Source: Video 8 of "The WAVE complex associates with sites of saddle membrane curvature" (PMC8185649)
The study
The authors use super-resolution microscopy to ask how the WAVE complex, an activator of the actin-nucleating Arp2/3 complex, is organised at the plasma membrane, and which of its partners matter for the shape of cell protrusions.

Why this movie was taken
It compares primary mouse bone marrow macrophages with and without the Arp2/3 complex subunit Arpc2. The cells carry a conditional Arpc2 allele; 4-hydroxy-tamoxifen (4-OHT) induces CreER-dependent deletion. Left panel: no 4-OHT, wild type. Right panel: with 4-OHT, Arpc2−/− (labelled "Arp2c −/−"). Both were stimulated with 100 nM PMA. The grey-scale signal is IRSp53-EGFP, a curvature-sensitive I-BAR protein used as a marker of both filopodial (finger-like) and lamellipodial (sheet-like) protrusions. TIRF-SIM imaging of the membrane near the coverslip, one frame every 10 s, 0 to 180 s on the printed clock. The left panel is black in the last frame, with no image shown. Scale bar 10 µm.

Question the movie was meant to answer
What do the cell shape, the protrusions and their movement look like with and without Arpc2, and where is IRSp53?

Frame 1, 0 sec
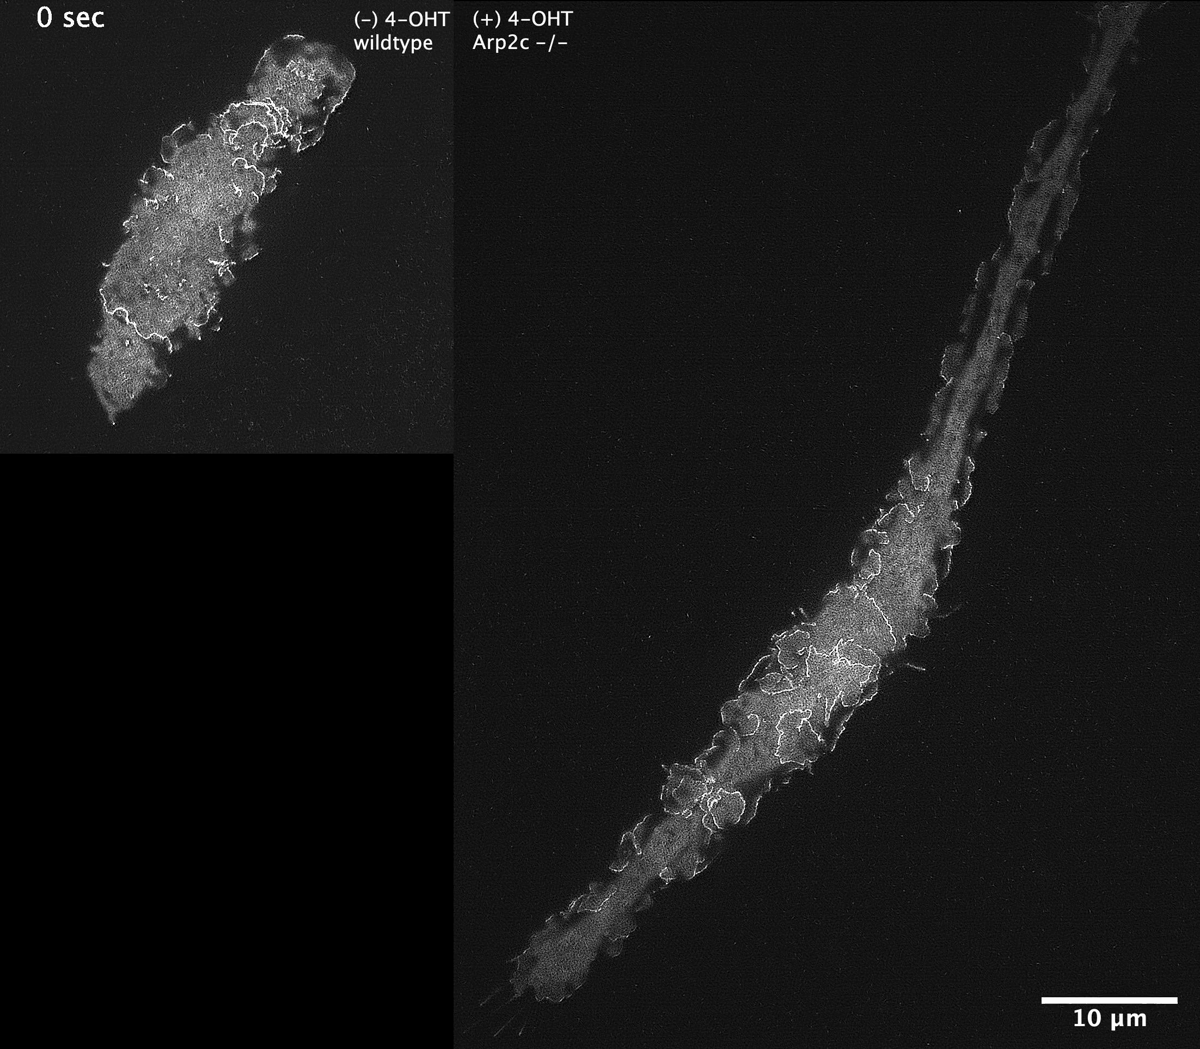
Macrophages crawl by pushing their membrane out with actin. In the usual pathway, active Rac recruits the WAVE complex to the membrane, WAVE switches on Arp2/3, and Arp2/3 branches new filaments into a network broad enough to drive a sheet-like lamellipodium. Formins and Ena/VASP proteins instead build unbranched filaments, often bundled into filopodia. IRSp53 binds membrane curved outward around a protrusion and can also bind Rac and WAVE, so IRSp53-EGFP marks protruding edges whichever actin machinery is behind them. PMA, which activates protein kinase C, stimulates spreading and ruffling. Removing Arpc2 asks what protrusion and shape remain without branching.

The wild-type cell is compact, about 33 µm long, with a rounded lamellipodium at one end rimmed by IRSp53, curved IRSp53 lines just behind it that are probably ruffles, and a tapered opposite end with little edge enrichment, probably the rear. Small protrusions also stud its flanks. The Arpc2−/− cell is drawn out to more than 85 µm, running out of the field, with no single dominant front. Yet it is not bare: small, IRSp53-edged lobes line its sides, and a few thin spikes extend from one tip. Some look sheet-like, which could mean Arp2/3-independent protrusion or leftover Arpc2. Whether these edges advance, only later frames can show.

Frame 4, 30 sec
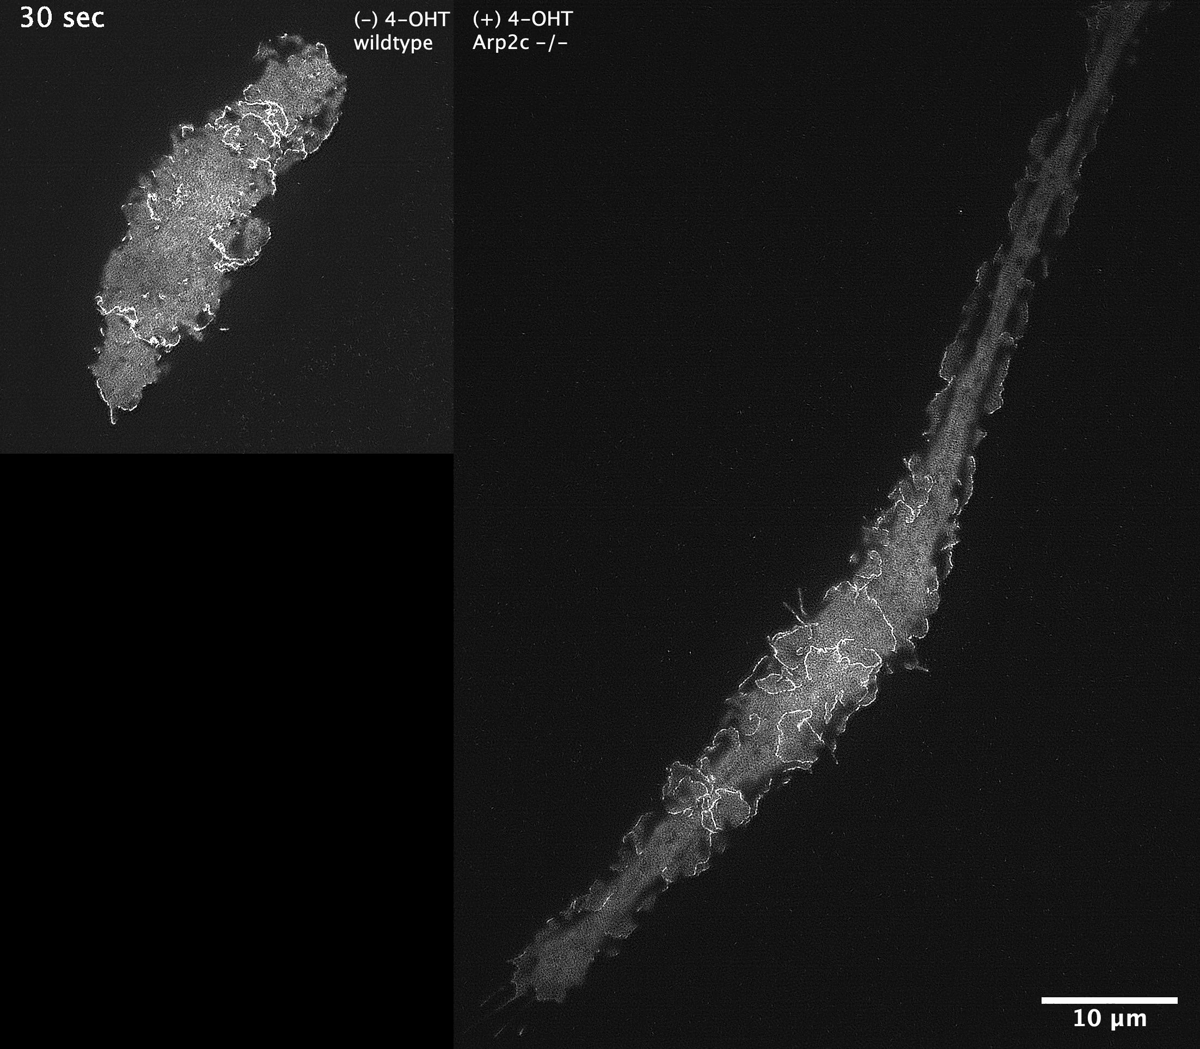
The wild-type macrophage is rebuilding its edge within tens of seconds, which fits rapid actin assembly and disassembly. On one flank, a small patch of membrane widens into a rounded lobe with an IRSp53-rich border, pushing out by roughly 1 µm, probably through local Rac-WAVE-Arp2/3 activity. Meanwhile the terminal lamellipodium loses its smooth IRSp53 rim, becomes ragged and draws in slightly on one side. The tapered end gains an IRSp53 rim by 30 s without clearly advancing, so my earlier reading of it as the rear is less secure.

The Arpc2−/− cell keeps its long shape and most of its lobes, but its edge is not frozen. Two thin spikes lengthen from the broad middle, and one on the opposite flank is gone by 10 s, so finger-like protrusion continues, perhaps driven by formins or Ena/VASP. Another spike on that flank keeps its tip fixed while faint membrane appears beside its shaft, as if a sheet were forming along it. A lobe can also be lost fast: one rounded flank lobe turns ragged and loses its IRSp53 outline between 20 and 30 s. Overall the wild-type edge still moves about twice as much per micrometre of border. IRSp53 at an edge therefore need not mean rapid advance.

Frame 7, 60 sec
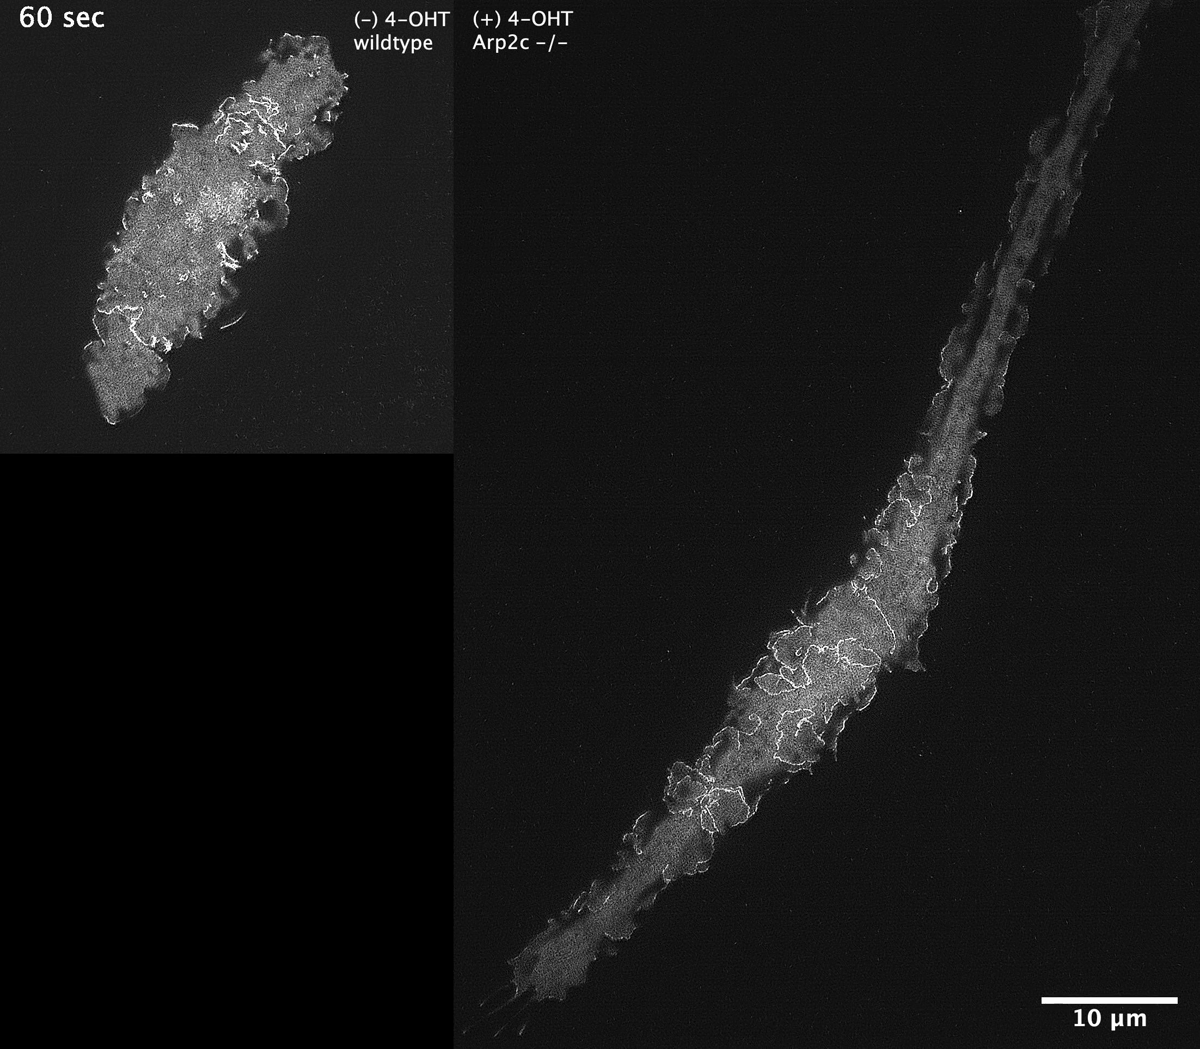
The wild-type macrophage is redistributing its protrusion around the perimeter, probably as short-lived patches of Rac-WAVE activity start and stop branched actin growth. At its tapered end the membrane fills in alongside the short tip spike by 40 s, so the spike is absorbed rather than pulled back, and the base then spreads sideways by almost 2 µm into a fan. IRSp53 lines the tip and then the flanks before fading along much of the border. This end is therefore protruding, so my first reading of it as the rear no longer holds. The earlier flank lobe is reshaped: a new IRSp53-lined edge forms nearer the terminal lamellipodium, jumping out by more than 1.5 µm within 10 s, while its other side collapses into bright folds. An apparently detached IRSp53 line also lengthens beside the cell, possibly the edge of a ruffle whose connecting membrane lies above the TIRF field. Together these changes enlarge the cell's contact with the coverslip.

The Arpc2−/− macrophage keeps its length. One spike at its middle has shortened and the other has faded. Sheets still grow, more modestly: one lobe on the thin arm enlarges by about 1.5 µm² over the 30 s, and membrane keeps filling in beside the fixed spike. No broad fan forms. This fits branching being needed for rapid, wide sheet expansion, though not for every sheet.

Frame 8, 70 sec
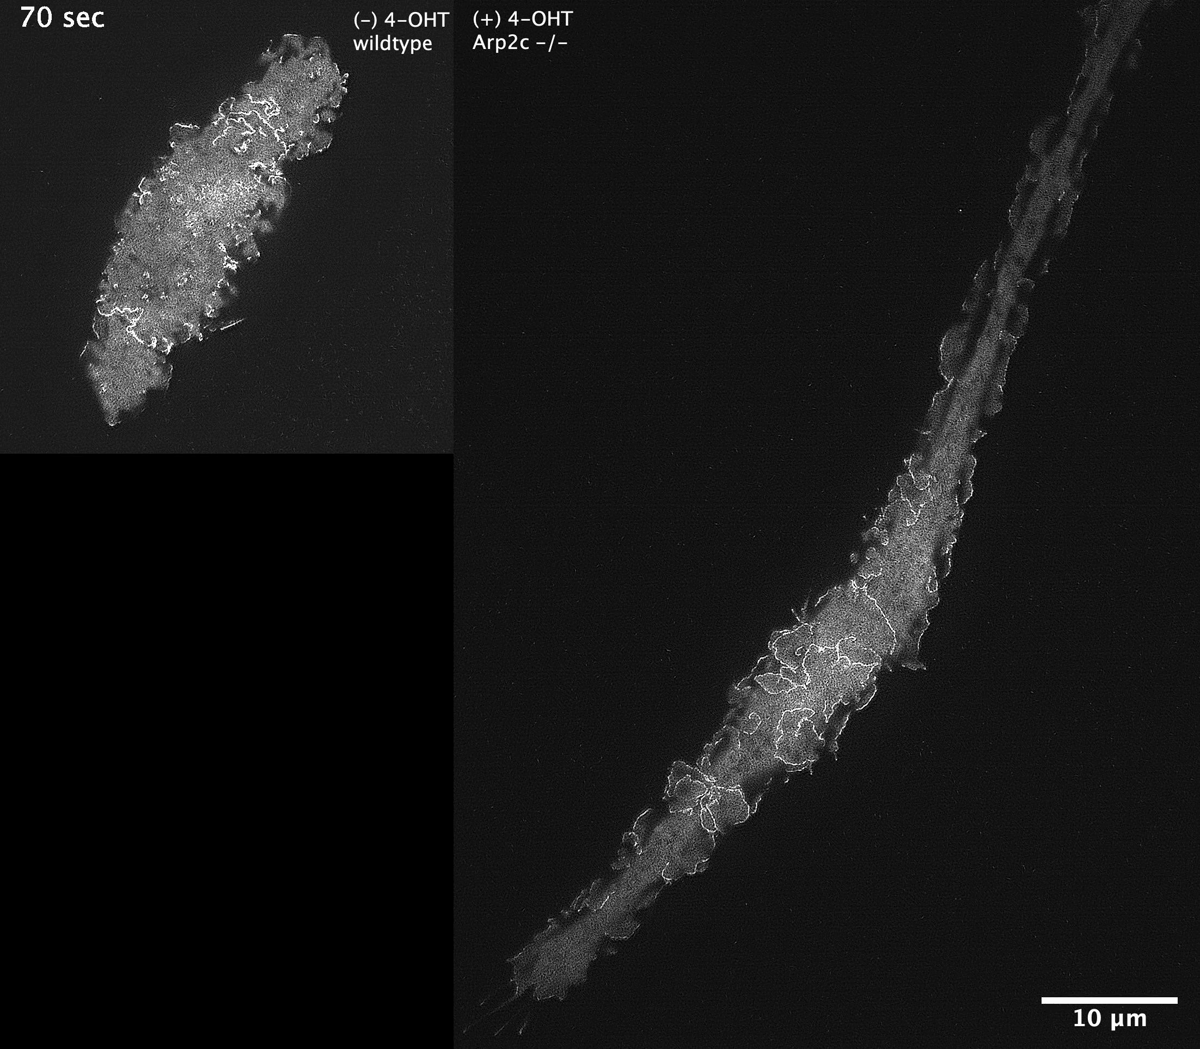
The wild-type macrophage is now folding and remodelling its edge more than extending it: area gained and lost nearly balance, whereas gains had clearly exceeded losses before 60 s. Branched actin growth has probably slowed around much of the border. The flank lobe near the terminal lamellipodium loses most of its IRSp53 rim within 10 s, while bright folds gather at its base. Its border draws in by only about 0.1–0.6 µm and leaves a faint arc outside, so the edge may have lifted off the coverslip or lost its sharp curvature as much as been pulled back by contraction and retrograde flow. On the opposite flank, an edge arc likewise fades as a brighter fold forms nearby. The fan at the tapered end stops widening, and its border becomes more notched, with a short IRSp53-lined spike at one corner.

The detached IRSp53 line straightens, and a dotted segment now leads from it toward the cell. I earlier called it a possible ruffle edge, but a filopodium-like process partly outside the TIRF field now fits better.

The Arpc2−/− macrophage keeps its long shape, tip spikes and internal IRSp53 lines almost unchanged. The lobe on its thin arm still grows by about 0.6 µm² and becomes rounder behind an IRSp53 rim, so its sheets are slower, not arrested.

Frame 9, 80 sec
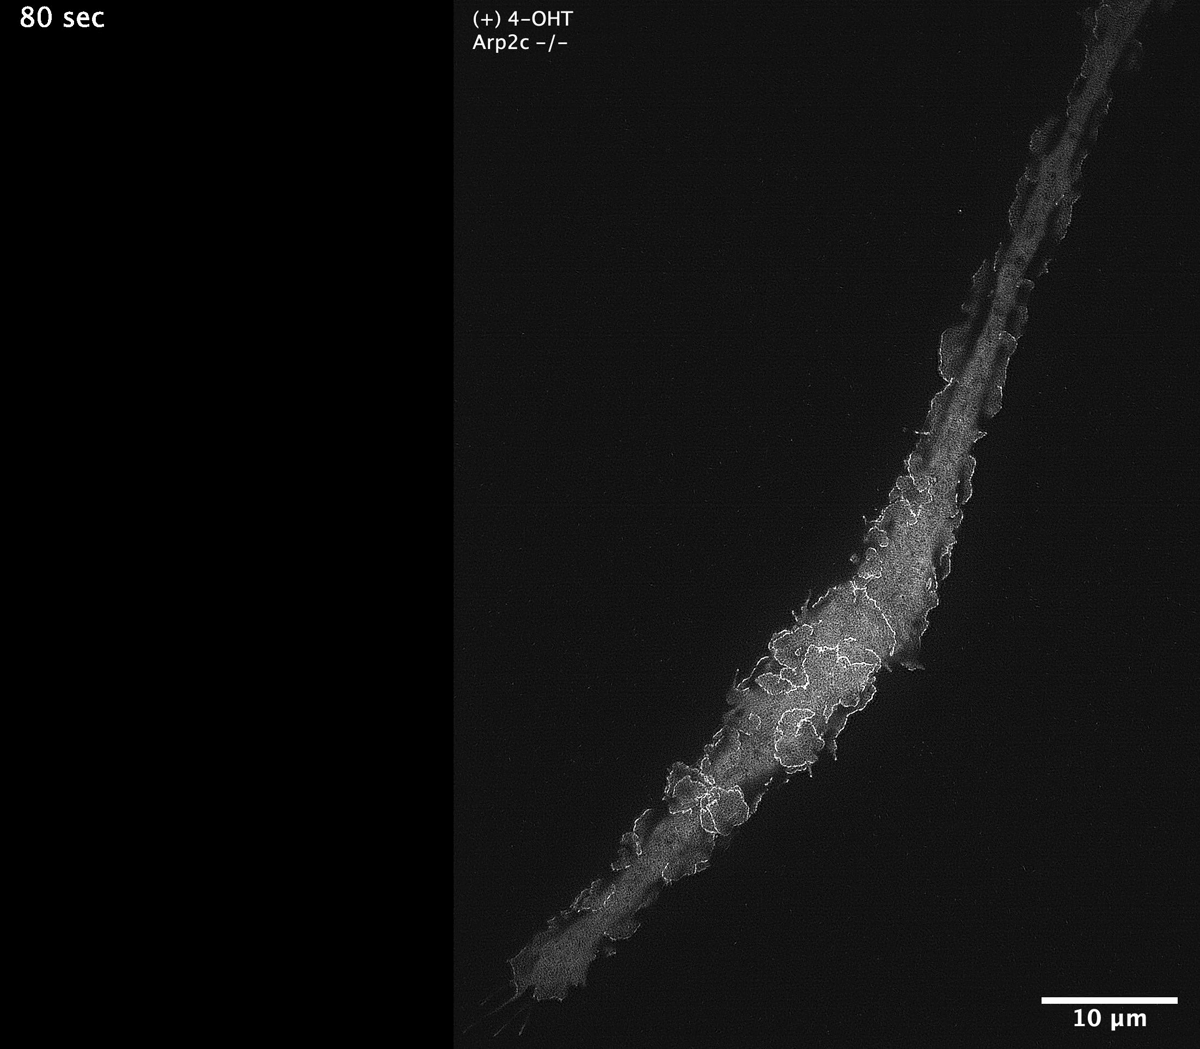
The Arpc2−/− macrophage holds its length and tip spikes while adding small, local protrusions. Beside the broad middle, a new spike about 1 µm long appears within these 10 s, and the rounded lobe on the thin arm keeps enlarging slightly. Most other lobes barely change. The long, curved IRSp53 lines across its broad middle largely persist, although those around one large rounded lobe shift. These internal lines are probably folds or overlapping lobe edges whose curvature keeps recruiting IRSp53. Their persistence suggests that IRSp53 can stay on curved membrane without rapid branched-actin growth, although exchange of individual molecules cannot be seen here.

The wild-type recording has ended: its panel is empty from 80 s, so this says nothing about that cell detaching or dying. The direct comparison therefore covers 0 to 70 s. Over 30 s steps in that time, the wild-type edge swept about twice as much area per micrometre of border as the mutant edge. The mutant is therefore slower, but not still.

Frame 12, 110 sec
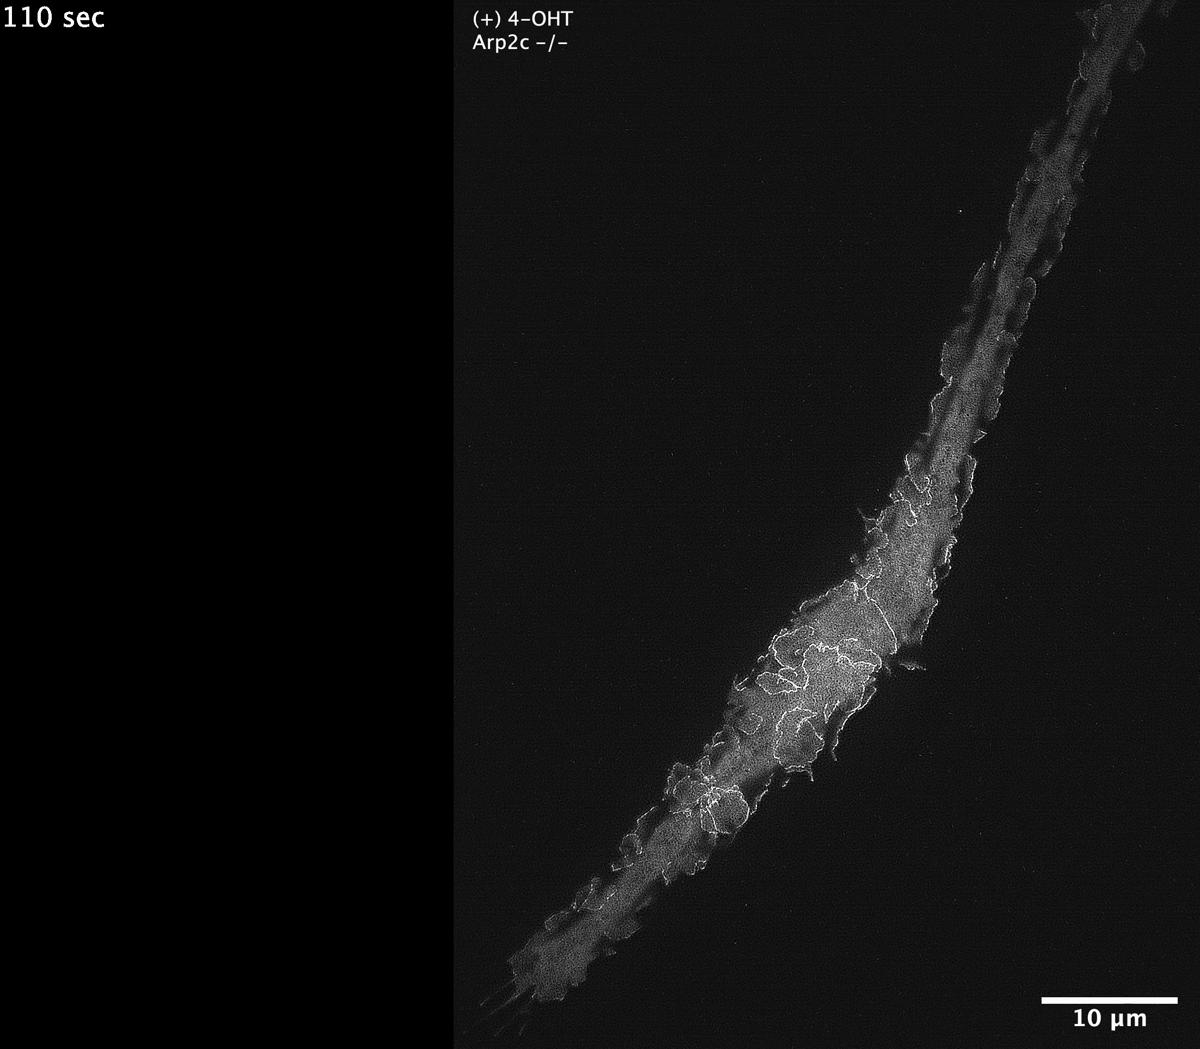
The Arpc2−/− macrophage is replacing some finger-like protrusion with sheet-like edge. At the broad middle, the spikes that earlier stood out shorten, and by 110 s a continuous IRSp53-lined border runs across their bases, up to about 0.5 µm farther out than the old edge between them. In Arp3-deficient fibroblasts, filopodia similarly served as tracks for cytoplasm advancing between them (PMC7882613), so this may be sheet growth guided by unbranched filaments, although leftover Arpc2 is also possible.

Elsewhere on the same flank, a thin spike grows from a stub to about 1 µm by 110 s, probably through formins or Ena/VASP. The spikes at the cell's tip keep their length and only flicker in brightness.

On the thin arm, one rounded lobe shrinks slightly while its neighbour swells and gains a clearer IRSp53 rim. Farther out, a broken fringe fills into a lobe of roughly 2–3 µm² between 100 and 110 s, by growing or by settling into the TIRF field.

Across the middle, the long IRSp53 line straightens and a new arch appears within the large rounded lobe, yet most lines persist. This fits membrane folds shifting under tension, with IRSp53 following their curvature, though the frames do not show the forces.

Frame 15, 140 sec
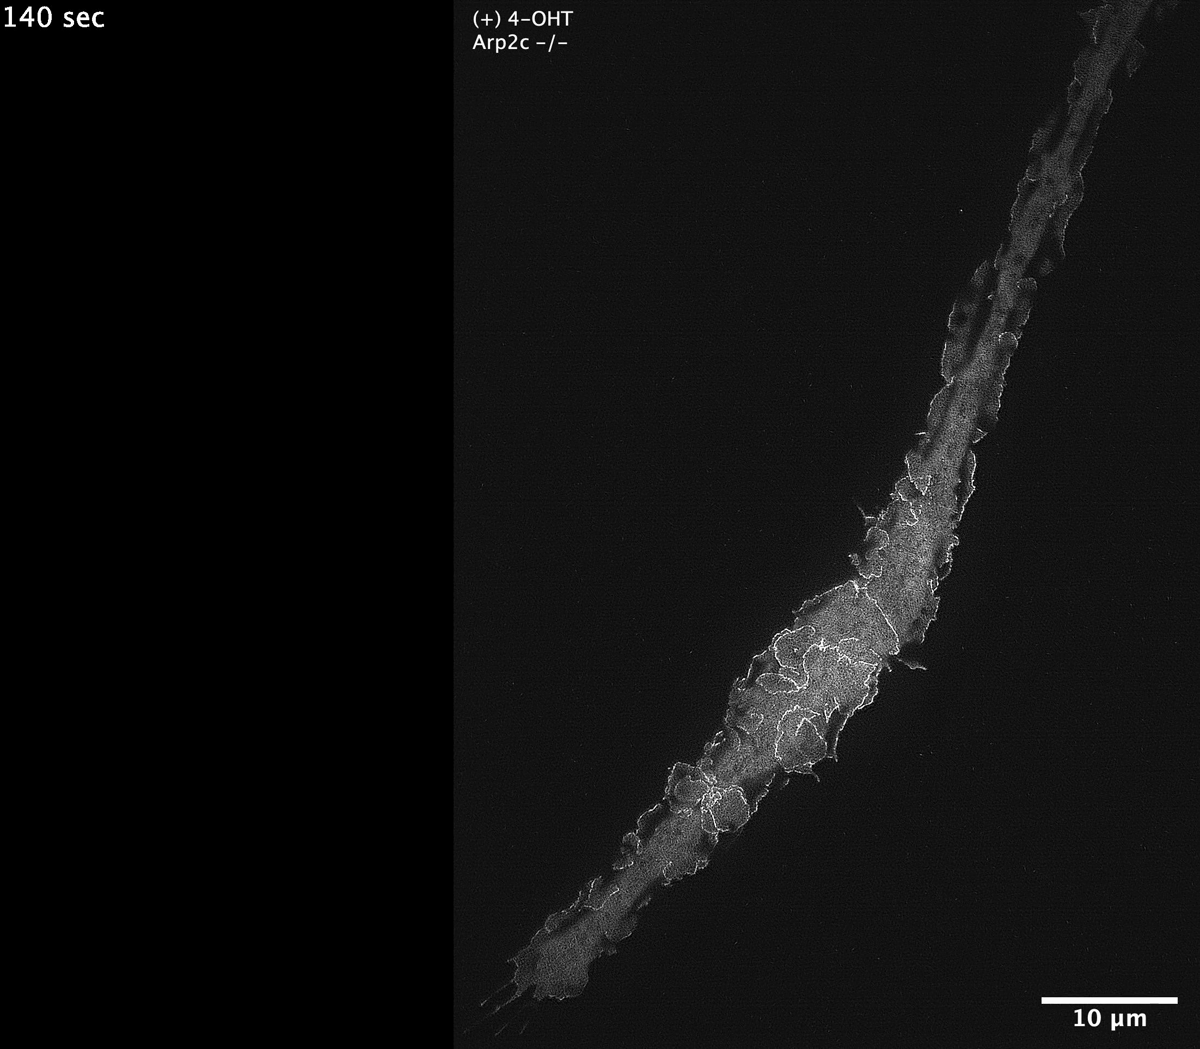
The Arpc2−/− macrophage keeps reworking its border locally, adding small sheets in several places with none spreading into a broad front. Beside the broad middle, the thin spike on one flank lengthens by about 0.7 µm by 130 s, a few hundredths of a micrometre per second, then its outer part fades by 140 s. That could be shortening or the tip rising out of the TIRF field. Just next to it, a small lobe becomes rounder and gains a clearer IRSp53 outline, so finger-like and sheet-like edges coexist within a few micrometres. At the cell's tapered tip, the notched border behind the spikes fills out into a smoother, rounded pad, and along the far arm lobes extend further. Formins or Ena/VASP could drive all of these, although leftover Arpc2 cannot be excluded for the sheets.

Across the middle, the tangled IRSp53 lines resolve into smoother curves, while the longest line and the outline of the large rounded lobe stay nearly in place. This fits folds or overlapping lobes slowly changing shape while IRSp53 tracks their curvature. The cell keeps its drawn-out shape and tip spikes; its contact area grows by only a few per cent, with no visible migration over this interval.

